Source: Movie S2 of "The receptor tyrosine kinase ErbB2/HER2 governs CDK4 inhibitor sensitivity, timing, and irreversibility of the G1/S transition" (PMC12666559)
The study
The authors use live imaging of cell cycle reporters in human breast cancer cell lines to examine how the receptor ErbB2/HER2 and CDK4 inhibitors affect the step from G1 to S phase. Cells are stimulated with the growth factor heregulin (HRG) in serum-free medium, and inhibitors are added later.

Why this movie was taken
It belongs to tests of drug dose for abemaciclib, a CDK4/6 inhibitor. MCF-7 cells stably expressing the FUCCI reporter received 10 nM HRG, then 50 nM abemaciclib 12 h later; 5 nM was used in other experiments. The construct carries PIP-tag-mNeonGreen, mScarlet-hGeminin and a nuclear marker, H2B-iRFP. By the paper's scheme, PIP-tag alone means G1, hGeminin alone S, and both together G2/M. Green is probably PIP-tag and magenta hGeminin, with overlap white, but the movie has no colour key. Single panel, 20× objective, one image every 20 min. The printed clock (h:min) runs from 12:00 to 72:00, apparently time after HRG. Scale bar 100 µm.

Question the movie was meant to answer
How do the cells and their reporter signals behave over time at this drug dose?

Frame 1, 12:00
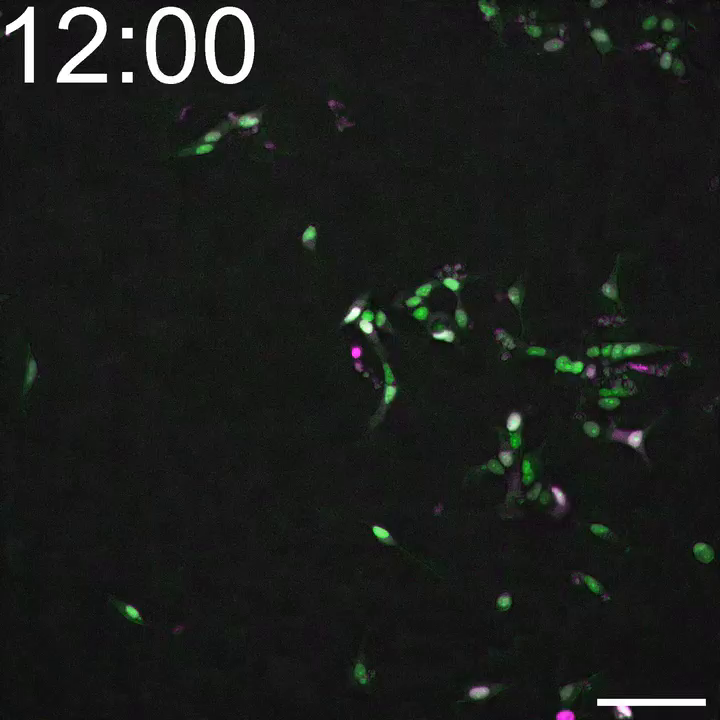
These MCF-7 breast cancer cells are being asked whether a growth-factor signal can still carry them from G1 into S phase once CDK4/6 is inhibited. From other work, HRG binds ErbB3 or ErbB4, which pair with ErbB2 and signal through ERK and PI3K/Akt to raise cyclin D. Cyclin D-CDK4/6 then starts phosphorylating Rb, freeing E2F to switch on S-phase genes. The reporters follow the outcome through protein destruction: CRL4-Cdt2 degrades PIP-tag on replicating DNA, whereas APC/C-Cdh1 keeps hGeminin low in G1 until that ligase is inactivated near S-phase entry.

At 12 h after HRG, when abemaciclib is added, most cells appear to be in G1, since PIP-tag dominates their nuclei in both the clusters and the scattered single cells. A minority carry both reporters, as expected for G2/M; these were probably already cycling before the drug. Cells with hGeminin alone are scarce: one nucleus cut off by the lower edge looks like a genuine S-phase cell, while the other such signals are mostly compact or fragmented bodies beside the clusters, which may be dying cells or autofluorescent debris. In the ring-like cluster, one double-positive nucleus is pressed against a round, vesicle-filled compartment. Many cells are spindle-shaped with thin processes, possibly a motile response to HRG, though no unstimulated cells are shown for comparison. The test is whether the G1 cells stay there.

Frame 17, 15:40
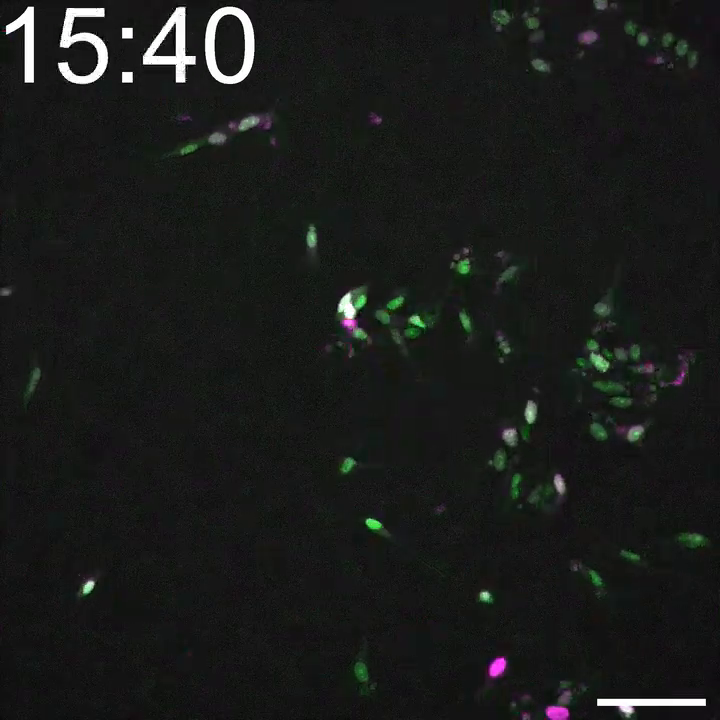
At least one cell enters S phase within about two hours of abemaciclib addition. An isolated cell at the lower edge carried both reporters at similar strength at 12:00; its PIP-tag then fell while hGeminin climbed, leaving hGeminin alone by about 14:00 and still at 15:40. This fits CRL4-Cdt2 destroying PIP-tag on newly replicating DNA while hGeminin escapes APC/C-Cdh1. My earlier G2/M reading was therefore too simple: some double-positive cells are probably in late G1, with APC/C-Cdh1 already inactivated before replication starts. Such a cell may have passed its need for CDK4/6 before the drug arrived, with CDK2 keeping Rb phosphorylated, although incomplete inhibition at 50 nM is also possible.

Most nuclei remain PIP-tag dominated, and I see no clear division. Meanwhile the cells stay motile: the ring-like cluster opens up, and one cell leaves the chain beneath its neighbour cluster, travelling roughly 80 µm. Migration evidently continues with the drug present.

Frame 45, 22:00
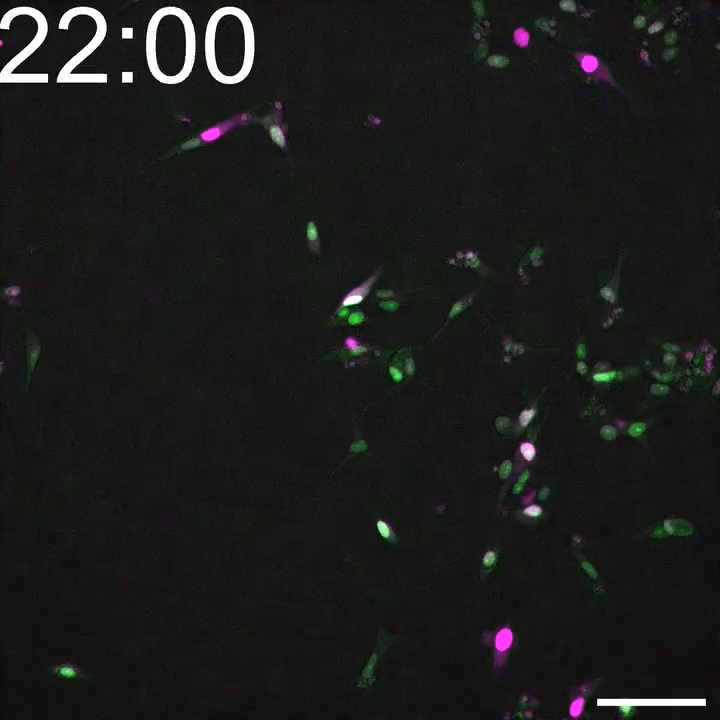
Cells are still entering S phase 4–10 h after abemaciclib. The middle cell of the upper chain loses its mixed signal from about 16:40 and carries strong hGeminin alone by 18:40. Two cells near the top do the same, one by 16:40 and the other later. A second cell at the lower edge follows by 18:00, and a faint nucleus in the lower right cluster by 22:00. In the later top cell and the lower right one, a weak PIP-tag signal fades before hGeminin becomes bright, so a strongly double-positive stage is not needed before replication. The isolated lower-edge cell has held hGeminin alone for about 8 h, consistent with a continuing S phase. The later entries suggest that the drug has not fully blocked CDK4/6, or that CDK2 sustains progress in cells close to commitment.

Other double-positive cells diverge. In the lower right cluster several gain hGeminin but keep PIP-tag, so replication has probably not begun in them. Two isolated cells shift back toward PIP-tag after 18:40, possibly as APC/C-Cdh1 regains activity before commitment. In the central cluster, a double-positive nucleus dims in hGeminin from about 18:00; a compact hGeminin-bright body then slides over it until 21:00 and hides the change. When the body moves off at 21:20 the nucleus is single and PIP-tag dominated, so this too looks like a return toward G1 without division. Most nuclei remain G1-like.

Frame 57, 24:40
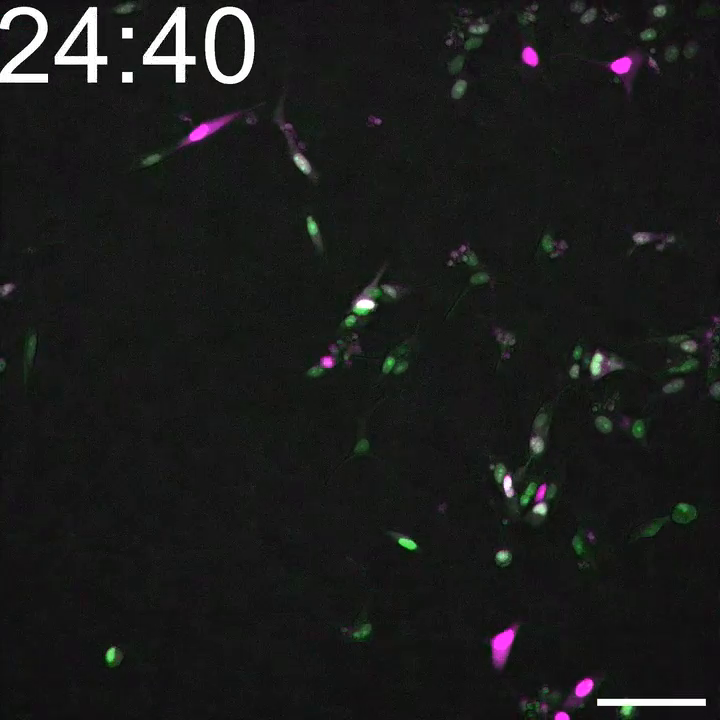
The committed cells are still replicating, while the uncommitted ones remain divided between advancing and falling back. The lower-edge cell, the upper-chain cell and the two top cells keep strong hGeminin without PIP-tag, so CRL4-Cdt2 is probably still active on their DNA. The lower-edge cell has now been in this state for over 10 h, within a plausible S-phase length, so it does not yet suggest stalled replication. In the lower right cluster, a faint hGeminin-dominated nucleus brightens, as expected when APC/C-Cdh1 stays off and geminin accumulates.

Its neighbour squeezes through the cluster, its nucleus deforming and recovering, yet stays double-positive. A nearby double-positive cell dims, while the isolated cell to its lower left shifts further toward PIP-tag, supporting a return to G1-like APC/C-Cdh1 activity. Conversely, a bright PIP-tag cell farther right seems to gain hGeminin as it spreads, though overlap with a neighbour could contribute. I see no clear division.

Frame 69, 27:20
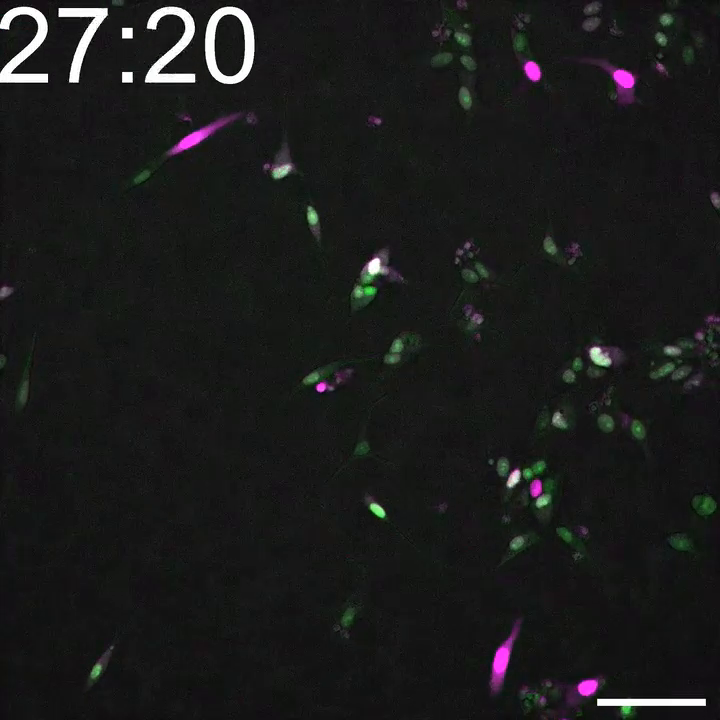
The cells committed to S phase still hold that state, while most others keep PIP-tag, so this interval separates the two groups without moving many cells between them. The lower-edge cell, the upper-chain cell and the two top cells still carry strong hGeminin without PIP-tag. PIP-tag should return once CRL4-Cdt2 loses replicating DNA in G2. The lower-edge cell has now gone about 13 h without it, which is becoming long for S phase and may mean slow replication, though it is too early to call it arrest. In the lower right cluster, one nucleus remains hGeminin-dominated and its double-positive neighbour shifts slightly toward hGeminin, possibly approaching replication.

Two isolated cells that were rounded at 24:40 spread into spindles, each with one nucleus, so their rounding was probably part of migration rather than mitosis. The central cluster splits into two groups, and a bright PIP-tag cell travels about 40 µm, so motility continues without resolved division.

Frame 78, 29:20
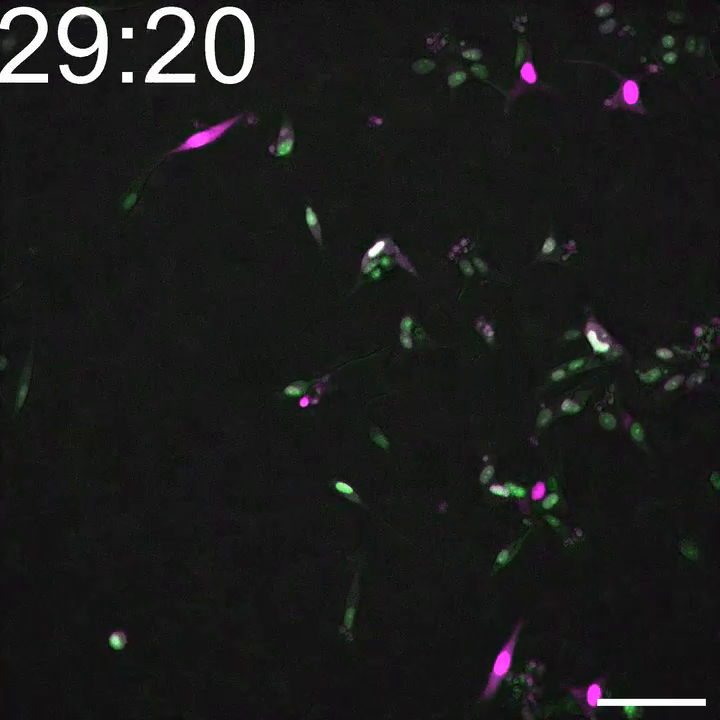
One S/G2 cell divides, about 16 h after abemaciclib, while the other committed cells stay S-like. The cell that already carried hGeminin alone at the lower edge at 12:00 fills a large round outline with the reporter at 28:00–28:20; by 28:40 the reporter has collapsed and two small rounded bodies lie side by side. That fits APC/C activation at anaphase and shows that a cell replicating when the drug arrived can still finish its cycle. The long-followed lower-edge cell has now kept hGeminin without PIP-tag for about 15 h, so CRL4-Cdt2 has probably stayed active. Slow or stalled S phase is becoming more plausible for it, but FUCCI alone cannot measure DNA synthesis. The upper-chain cell, the two top cells and a second lower-edge cell hold the same state. In the lower right cluster, a faint hGeminin-only signal appears from about 28:00, possibly a new S-phase entry.

Among uncommitted cells, the single cell between the upper chain and the central cluster gradually loses its mixed signal and becomes PIP-tag dominated by 29:20, without dividing. This again suggests restored APC/C-Cdh1 activity. The double-positive cell in the lower right cluster elongates and dims but keeps PIP-tag, weakening my suggestion that it was about to replicate.

The isolated lower-left cell rounds abruptly between 28:40 and 29:00, still carrying PIP-tag and some hGeminin. Mitosis, detachment or a motile pause are all possible; one compact body remains.

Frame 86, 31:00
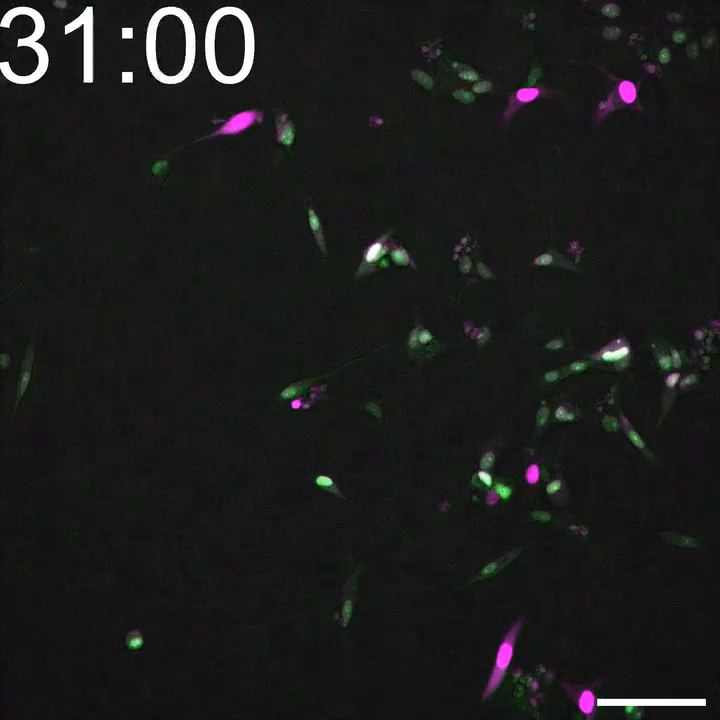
A further cell probably enters S phase about 17–19 h after abemaciclib. In the lower right cluster, the faint hGeminin-only signal beneath the bright double-positive nucleus becomes a rounded nucleus by 30:40 and lacks PIP-tag, as expected if CRL4-Cdt2 is already active while hGeminin is only starting to build up. Commitment before the drug cannot easily explain so late a start, so the block looks incomplete. The bright double-positive nuclei themselves keep PIP-tag.

The earlier committed cells remain in the S-like state while continuing to migrate, so movement is not tied to finishing replication. The two top cells, the upper-chain cell and the two lower-edge cells still carry strong hGeminin without PIP-tag. The long-followed lower-edge cell has now done so for about 17 h, strengthening the case for slow or stalled S phase.

The upper-chain cell shortens and moves about 40 µm toward the cell ahead. Its PIP-tag-positive partner rounds by 30:00 and follows a similar distance along a thin connection, perhaps pulled as adhesions release. A PIP-tag cell leaving the lower right cluster also rounds, then re-spreads as a spindle with one nucleus. Rounding in these G1-like cells therefore probably reflects migration rather than mitosis. The isolated lower-left cell stays compact and undivided about 2 h after rounding, making normal mitosis less likely.

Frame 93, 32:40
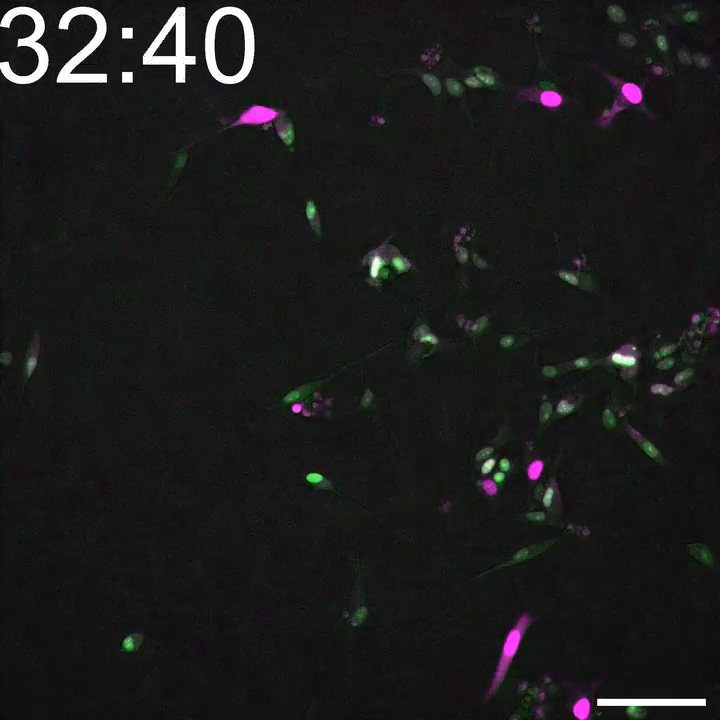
The newest S-phase cell consolidates while another pre-replicative cell falls back. In the lower right cluster, the faint hGeminin-only nucleus brightens steadily and is a distinct S-like nucleus by 32:40, about 20 h after abemaciclib. In contrast, the isolated bright cell left of that cluster gradually loses its mixed signal and is strongly PIP-tag dominated by 32:40, with one undivided nucleus. Falling hGeminin probably reflects renewed APC/C-Cdh1 activity. The same drug therefore leaves some cells to advance and others to retreat. The two top cells, upper-chain cell and two lower-edge cells still lack PIP-tag; the long-followed one has done so for over 18 h, so slow or stalled replication remains likely.

The upper-chain cell reaches the cell ahead, while its rounded partner re-spreads as a single-nucleus spindle, again linking rounding to migration. In the central cluster, the bright double-positive nucleus narrows beside a round PIP-tag body, perhaps squeezed by its neighbour. In the lower right cluster, an irregular PIP-tag signal resolves into two small nuclei. Without prior strong hGeminin in that signal, overlapping cells moving apart are more likely than mitosis, though fragmentation is possible.

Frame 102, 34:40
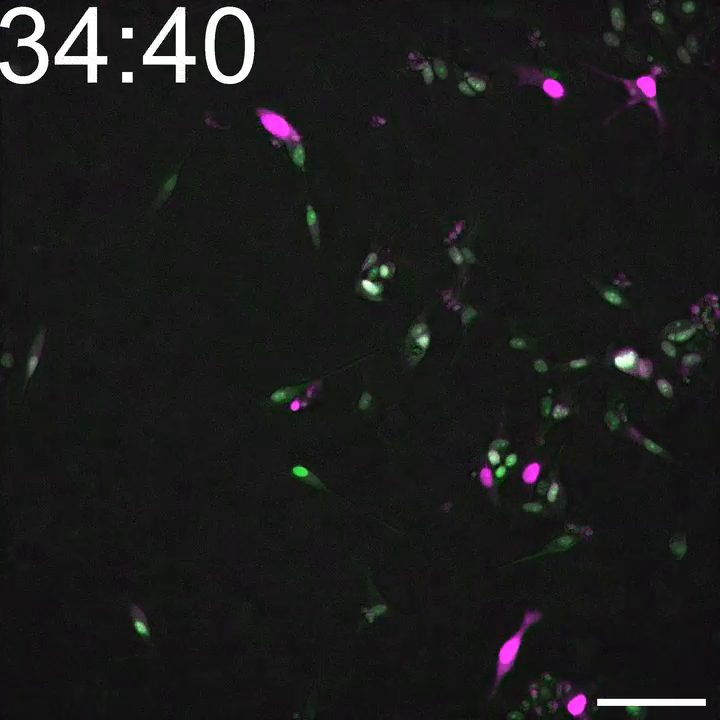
The G1-like and S-like groups persist, now about 22 h after abemaciclib, with no further division in this interval. The newest S-phase nucleus in the lower right cluster keeps gaining hGeminin and still lacks PIP-tag, as expected for continuing replication. The long-followed lower-edge cell has kept hGeminin without PIP-tag for over 20 h, which strengthens the case for slow or stalled replication, though DNA synthesis itself is not measured.

The isolated lower-left cell, compact for over 4 h, re-spreads into a spindle between 33:20 and 34:00 with one nucleus still carrying PIP-tag and some hGeminin. Its rounding was therefore probably an adhesion or motility pause, although mitosis abandoned without division is not excluded.

In the right-hand cluster, a bar-like double-positive nucleus widens into a bright rounded one. Because it keeps both reporters and yields no paired daughters, a squeezed nucleus relaxing is more likely than mitotic exit. The elongated double-positive nucleus in the central cluster also shifts among its neighbours without dividing.

The upper-chain cell retracts its long process and moves toward its PIP-tag-positive partner, so the S-like state still does not stop migration.

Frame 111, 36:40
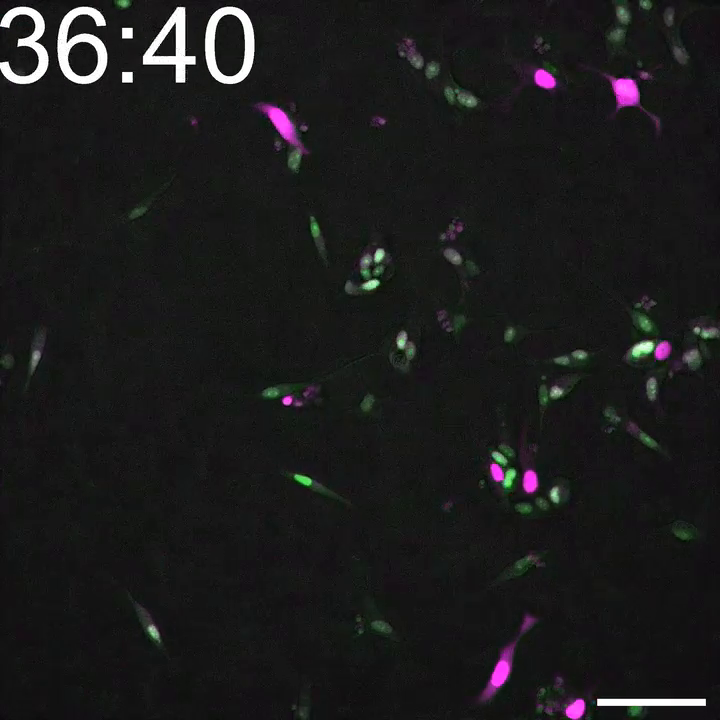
A cell in the right-hand cluster appears to enter S phase about 23-24 h after abemaciclib, so the block is still incomplete this late. The dim, mixed-signal nucleus beside the bright double-positive one becomes hGeminin-dominated from about 35:20, then brightens with hGeminin alone by 36:40. CRL4-Cdt2 is probably clearing PIP-tag on newly replicating DNA while APC/C-Cdh1 stays off. Such a late start is hard to attribute to commitment before the drug; residual CDK4/6 activity or slowly accumulated CDK2 activity is more plausible.

Its bright neighbour elongates into a lobed nucleus by 36:00 and shifts slightly toward PIP-tag. This weakens my simple squeezed-nucleus reading: overlapping nuclei, a binucleate cell or mitotic exit are all possible, but no separated daughters appear.

The earlier S-like cells, including two in the lower right cluster, still lack PIP-tag, the long-followed one now for over 22 h. One top cell retracts and re-forms processes, so these cells remain motile.

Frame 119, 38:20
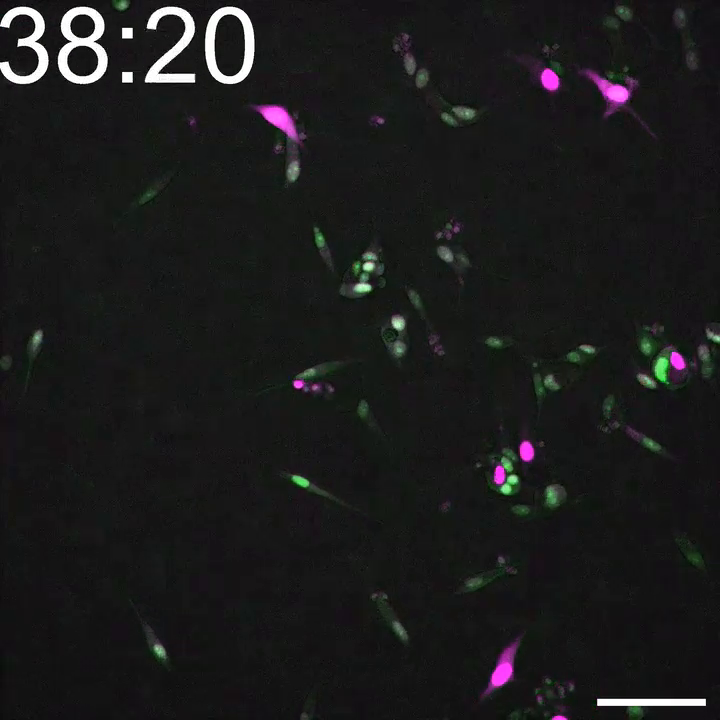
In the right-hand cluster, the bright double-positive cell loses hGeminin without dividing. Its lobed nucleus is clearly PIP-tag dominated by 37:20 and stays that way, so APC/C is probably degrading geminin again. That fits a return to G1, or G2 or mitotic exit without division; FUCCI alone cannot separate these.

The nucleus also bends into a crescent around the newly S-like neighbour, which sits inside a rounded outline. A cell-in-cell structure (entosis), reported elsewhere in MCF-7, is possible, but so is tight overlap. If confirmed, much of the nuclear distortion I noted before would come from mechanical compression.

The long-followed lower-edge cell has now lacked PIP-tag for about 24 h, making a normal S phase still less likely. One hGeminin-only cell moves about 30 µm out of the lower right cluster. A G1-like cell right of the central cluster elongates with its granular bodies trailing behind, so these are probably attached to or inside the cell rather than loose debris.

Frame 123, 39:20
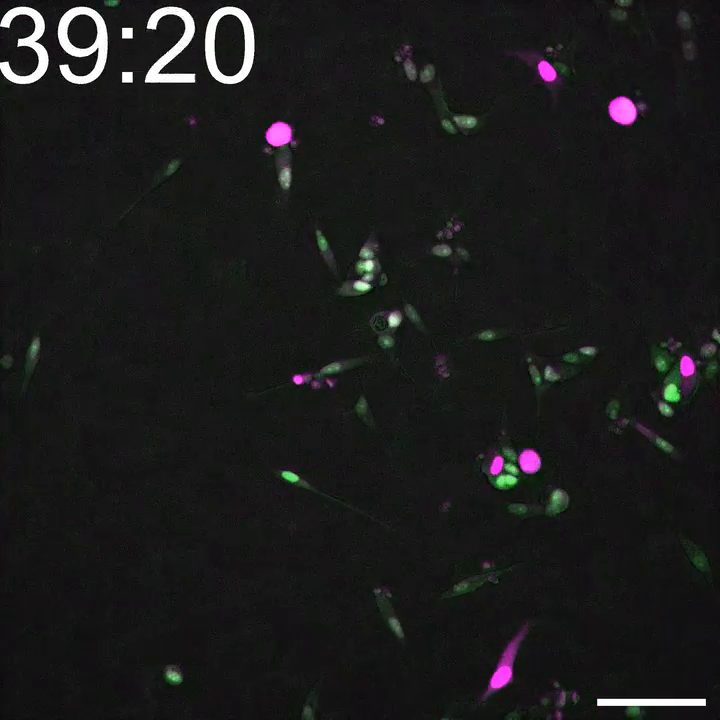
Three hGeminin-positive cells now probably enter mitosis. In the right-hand of the two top cells, hGeminin spreads from the nucleus through the whole cell by 38:40, as expected when the nuclear envelope breaks down, and the cell is a smooth ball by 39:00. The upper-chain cell and the hGeminin cell beside the lower right cluster round by 39:20. Neither daughters nor hGeminin loss is visible yet, so APC/C has probably not started anaphase; detachment before death remains possible.

My stalled-replication reading therefore looks wrong for these cells: the long hGeminin-dominated state probably included G2. In the upper-chain and right-hand top cells the PIP-tag signal has crept up modestly over the last few hours, as expected after S phase, though spill-over from saturated hGeminin could do the same. The long-followed lower-edge cell stays spread, so its state is unresolved.

The isolated lower-left cell also rounds again, but stays small and PIP-tag dominated, favouring a motile pause. In the right-hand cluster the shared outline stretches into a teardrop and the crescent nucleus becomes more compact, yet the two cells stay pressed together, so overlap and entosis both remain possible.

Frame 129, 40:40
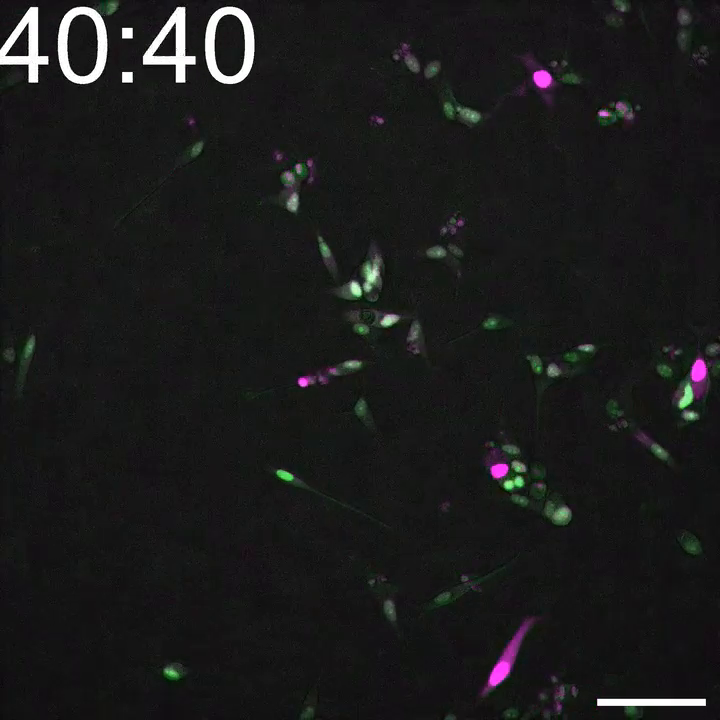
Three S/G2 cells complete mitosis together, about 28 h after abemaciclib, adding to the lower-edge division at 28:40. The upper-chain cell and the right-hand top cell each become two by 40:20, roughly 1 to 1.5 h after rounding or nuclear-envelope breakdown, so mitosis itself is not obviously delayed. hGeminin collapses within 20–40 min as APC/C becomes active at anaphase, and PIP-tag appears in the small paired daughters, as expected for G1. Each daughter's two-sided pattern may partly reflect movement between channel exposures. The rounded cell beside the lower right cluster also loses hGeminin by 40:20, leaving two dim bodies with PIP-tag rims that are probably its daughters.

Division makes permanently stalled replication and pre-death detachment wrong for the first two cells and unlikely for the third. The upper-chain cell took about 22 h from S-like state to division and the lower right one about 18 h, so S/G2 may be slow. The drug now faces newborn G1 cells. The long-followed lower-edge cell stays spread and hGeminin-positive, still unresolved.

